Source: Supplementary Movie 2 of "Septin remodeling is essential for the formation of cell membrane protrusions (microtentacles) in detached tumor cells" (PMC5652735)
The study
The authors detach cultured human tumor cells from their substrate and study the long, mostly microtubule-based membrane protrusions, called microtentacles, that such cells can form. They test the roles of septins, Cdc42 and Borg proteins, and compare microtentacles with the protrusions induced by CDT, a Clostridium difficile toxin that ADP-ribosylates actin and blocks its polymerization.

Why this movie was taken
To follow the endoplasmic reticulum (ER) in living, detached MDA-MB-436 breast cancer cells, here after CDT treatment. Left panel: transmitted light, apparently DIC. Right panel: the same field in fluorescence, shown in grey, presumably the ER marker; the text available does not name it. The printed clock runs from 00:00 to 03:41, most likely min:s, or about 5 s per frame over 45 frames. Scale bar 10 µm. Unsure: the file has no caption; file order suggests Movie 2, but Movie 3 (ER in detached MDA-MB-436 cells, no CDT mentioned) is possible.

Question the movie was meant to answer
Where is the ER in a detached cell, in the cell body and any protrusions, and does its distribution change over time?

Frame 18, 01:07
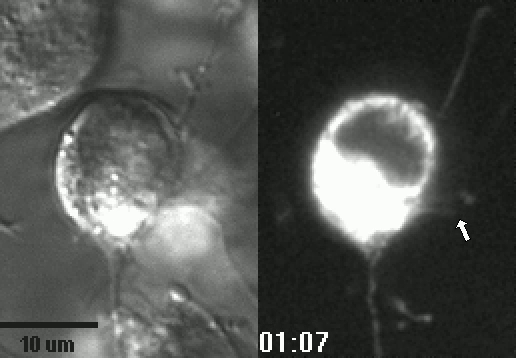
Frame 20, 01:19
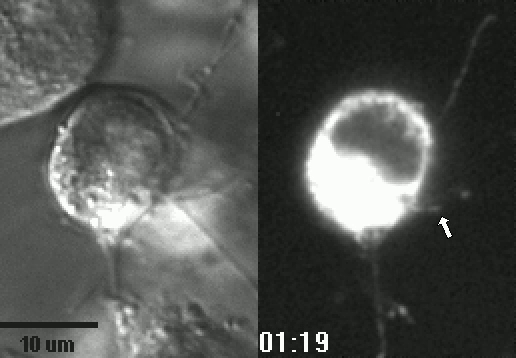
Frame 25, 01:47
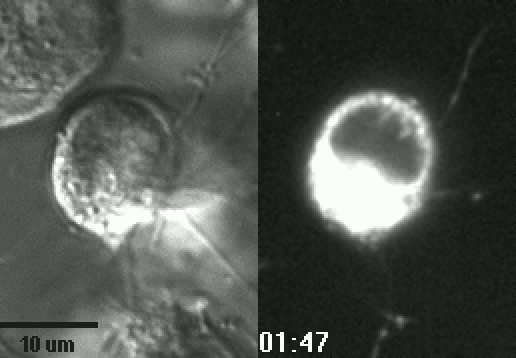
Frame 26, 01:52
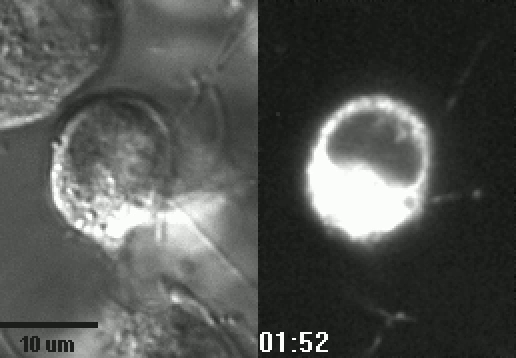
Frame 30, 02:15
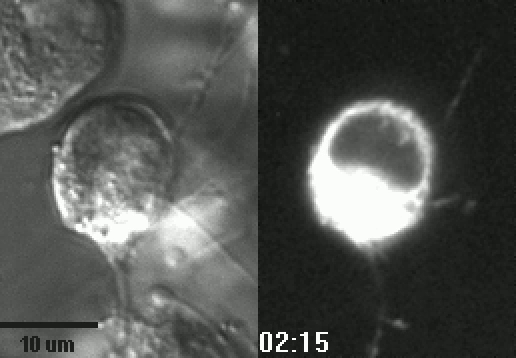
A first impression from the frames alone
The beaded process arches while its reach and contour both increase, as if fed from its base against a resisted tip. Seen: the bead lies about 4-4.5 µm from the flank early on. The shaft begins to arch at 02:32 and is a hook by about 03:13. Afterwards the end lies farther out, and the curved contour looks like roughly 6-7 µm by 03:36-03:41 (estimated by eye). Unbending a fixed-length shaft cannot increase both curvature and reach between 02:32 and 03:13. Known: a stiff filament bundle buckles when lengthened under compression. Inference: microtubules may polymerize or slide outward from the base while drag, membrane tension or tip adhesion resists, so the process bows and then relaxes outward. A process rotating into the image plane would also show more contour, so the notes' conclusion that extension is unproven still stands. The order of arching first and reach later is the new clue.

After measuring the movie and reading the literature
Bent cell process appears to lengthen; growth unproven
One thin, ER-containing process on one detached, toxin-treated tumour cell looks more arched and then longer late in the movie, but parts of it are missing from the optical slice until near the end and it stops lengthening once all of it can be seen, so a bent process turning into view fits somewhat better than one growing from its base, although a single slice cannot settle it.

The test that would decide between growth and turning, three-dimensional length or a mark on the shaft, cannot be run: the movie is one confocal plane with an ER label only. Everything here concerns one process on one cell (1 of 1); it could not be followed in the one comparable movie.

What is seen. A thin ER-containing process with a bright end bead leaves the right flank of a detached, toxin-treated cell, the same cell as in Supplementary Figure 3A. From 02:32 it is arched. Its visible length rises from 3.6 to 4.2 to 4.9 µm, while the chord stays at 3.5 µm before rising to 4.6 µm. So the reader's order, arch first and reach later, holds in projection. It is not the whole story: the bead's distance from the cell had risen to 4.4 µm and fallen back before the arch.

What limits it. The piece just before the bead is lost in noise in 10 of 13 frames 26-38, but in only 1 of 7 frames 39-45. Lengths before frame 39 are therefore likely too short. Once the link is visible, length shows no rise. The root crossing also shifts 2.3 µm along the flank without detected in-plane turning, and the top-right strand leaves the slice at times. These fit a bent process swinging into the slice, which I put at 60%.

What speaks against this. Length does not correlate with shaft contrast; holding contrast fixed leaves a rise of 0.016 µm/s; and in frames 33-42, where the shaft is well seen, the slope is 0.028 µm/s. Shaft contrast even falls late, when length is greatest. The top strand is linked to length only by a shared trend, and focus of the neighbouring cell shows no link. Of the early bent ends I first saw, only frames 6 and 13 of 27 stand out. Real lengthening (22%) and ER moving inside a fixed process (12%) thus stay open.

Untested: cause and mechanism. Feeding from the base against a resisted tip has no shaft mark and no visible tip contact behind it. Drag alone is, by my estimate, thousands of times too weak to buckle a microtubule; adhesion is untested.

Bent, highly dynamic CDT protrusions are already described (PMC2757728), and curved ones appear in Supplementary Figure 2B. What remains new is one projected time course, of low interest without a z-stack.

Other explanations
1. Real lengthening of the process, cause open (about 22%). For: the rise in f33-42 is not removed by contrast. Against: the unseen piece closes in the same interval, and growth is absent in f39-45. The slope, 0.016-0.028 µm/s, is 6-16 times below EB3 comet speeds after CDT (0.17-0.23 µm/s, PMC2757728); this neither requires nor excludes growth. 
2. ER moving within a process of fixed length (about 12%). For: ER-GFP labels only some protrusions, and the authors' arrow follows a nearby ER strand that shortens. Against: DIC shows an arc at the same place, clearest in f34-45, so at least the bend belongs to the process. Earlier DIC is too crowded to trace. 
3. Base feeding against a resisted tip, the reader's reading (about 5%). Needs a shaft mark moving outward (cannot be run) and tip resistance (none visible; the bead moves). By my estimate from standard mechanics, drag at this speed is of order 0.001 pN against several pN to buckle one 5 µm microtubule; so drag alone fails, while adhesion or membrane force is untested. 
4. Noise or tracing error as the whole effect (about 1%): the arch is visible in consecutive frames, though the f33-38 lengths are biased by the gap.

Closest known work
Nearest, PMC2757728 (passages opened): CDT protrusions are thin, highly dynamic, later bent and corkscrew-like, with EB3 comets entering; authors favour polymerisation over sliding. Same toxin and bent shapes; differs in adherent Caco-2 cells and microtubule label. 
PMC5652735 (source, opened): same cell, ER in protrusions; no arch described. 
PMC8960877 (opened): filopodia sweep, bend, buckle and change length in 3D; actin-based, with z-stacks. 
PMC4891134 (opened): drift of untethered MDA-MB-436 cells blurs microtentacle stacks; same imaging limit. 
PMC4467435 (opened): microtentacles form when outward microtubule force beats the cortex; no single-process tracing in the passages read. 
Left as new: only the projected time course of one ER-labelled bent process; no new mechanism.

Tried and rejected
Focus of the shaft as a full explanation of length: rejected, no correlation. Stage defocus: no support. In-plane rotation of the cell: not detected, with 1-3° error on synthetic rotations. Pre-existing curl in f14 and f18: withdrawn after measuring bead elongation. Frame-by-frame coupling with the top strand: absent after detrending. My earlier label 'artefact' was too strong and is withdrawn. Technical: flank-threshold start jumps with the halo, replaced by a fixed column; traces in f13-15 failed and f35 is unstable (SD 0.66); first top-strand measure was a bug, fixed; integrated ER signal too variable.

